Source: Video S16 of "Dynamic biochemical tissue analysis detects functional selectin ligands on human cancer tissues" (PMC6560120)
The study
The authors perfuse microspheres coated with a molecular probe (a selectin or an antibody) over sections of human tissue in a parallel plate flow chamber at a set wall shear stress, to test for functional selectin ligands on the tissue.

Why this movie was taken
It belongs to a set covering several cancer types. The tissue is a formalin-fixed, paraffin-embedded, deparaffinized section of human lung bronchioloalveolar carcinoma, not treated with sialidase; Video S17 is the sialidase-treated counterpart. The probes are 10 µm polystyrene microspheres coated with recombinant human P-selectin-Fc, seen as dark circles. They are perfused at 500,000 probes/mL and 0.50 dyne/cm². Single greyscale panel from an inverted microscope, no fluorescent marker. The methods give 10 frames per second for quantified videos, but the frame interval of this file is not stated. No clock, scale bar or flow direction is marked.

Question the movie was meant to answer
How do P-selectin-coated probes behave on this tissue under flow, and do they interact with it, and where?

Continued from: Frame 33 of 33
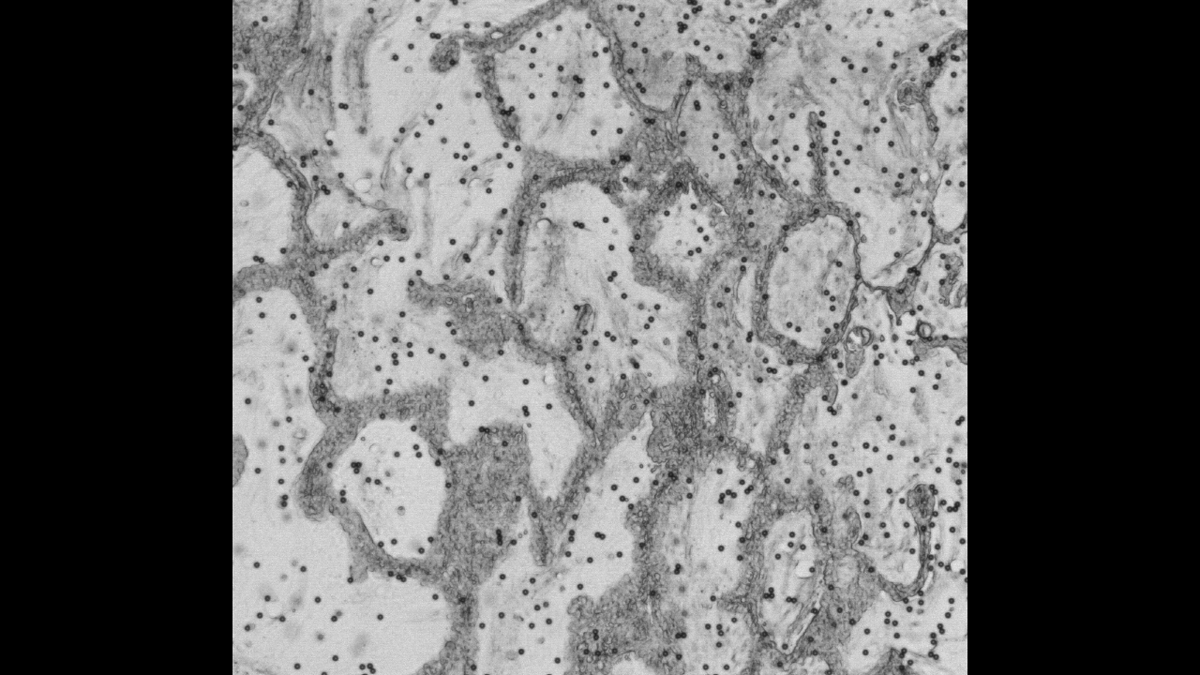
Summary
The fixed lung carcinoma section acts as a passive, uneven ligand surface: flow drags P-selectin probes across it, and whatever glycans survive processing can brake them. P-selectin bonds break and re-form quickly, so repeated bonding should turn free travel into creeping or temporary arrest. No frame interval is given, so times are frame numbers.

At frame 1 probes already lay over epithelium and luminal material. By frame 4 some held, many crept and others passed, and these behaviours coexisted to the end: still probes, creepers covering about 0.15 diameters per frame, and a stream mostly moving about four, all moving probes going the same way. From frames 20 to 32, 277 of 367 probes followed crept downstream and 88 held. About 530 dark spots were detected in focus at both the start and the end. From frames 17 to 30 about 20 probes were seen slowing out of the stream, so exchange looks near steady. The tissue itself did not change; its altered sharpness was refocusing.

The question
P-selectin probes do interact with the section: some arrest, most of the slow ones creep in a rolling-like way, and others pass freely nearby. Slowing occurs in streaky luminal matrix, along epithelial edges and in nearly clear lumens, so it is widespread and not confined to tumour cells. In the sialidase-treated counterpart, Video S17, far fewer probes stay near a very similar section, and only 3 of 107 slow probes creep while 104 hold. Creeping therefore probably depends on sialic acid, whereas much of the full arrest may be nonspecific. The stream in S17 advances about half as far per frame, so timing or flow may differ, and each condition is one movie. Turning of close pairs supports rolling, but single-probe rotation cannot be seen. Selectin specificity still needs control probes or blocking on this tissue.

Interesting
1. A side-by-side pair in the rounded lumen can be followed through all frames, covering about ten diameters in bursts: held to frame 5, paused again from frames 24 to 31, then moving on. It tumbles between side by side and upright as it goes. Such stop-and-go creep suggests bond replacement more than a single snag. I am fairly sure it is one pair, though passing probes touch it. Full-rate tracking, with EDTA or blocking anti-P-selectin, would test this.

2. In the matrix-filled oval lumen, one of two probes near the lower wall stays put throughout and the other creeps only about one diameter. Three of 10 slow probes there are immobile and the creepers are slower than average, whereas all 10 in the large clear airspace creep. Denser matrix might carry more ligand, or simply trap probes. My confidence is low. Mapping dwell times against mucin and sialyl Lewis stains, with control probes, could separate these.

3. Dark clumps in some septa, such as beside the arched lumen, persist throughout. They resolve into probe-sized rings in twos or more, so they are more likely stuck probes than pigment. They never creep, like the probes left after sialidase, and would inflate counts of specific arrest. My confidence is moderate; imaging before perfusion would tell.

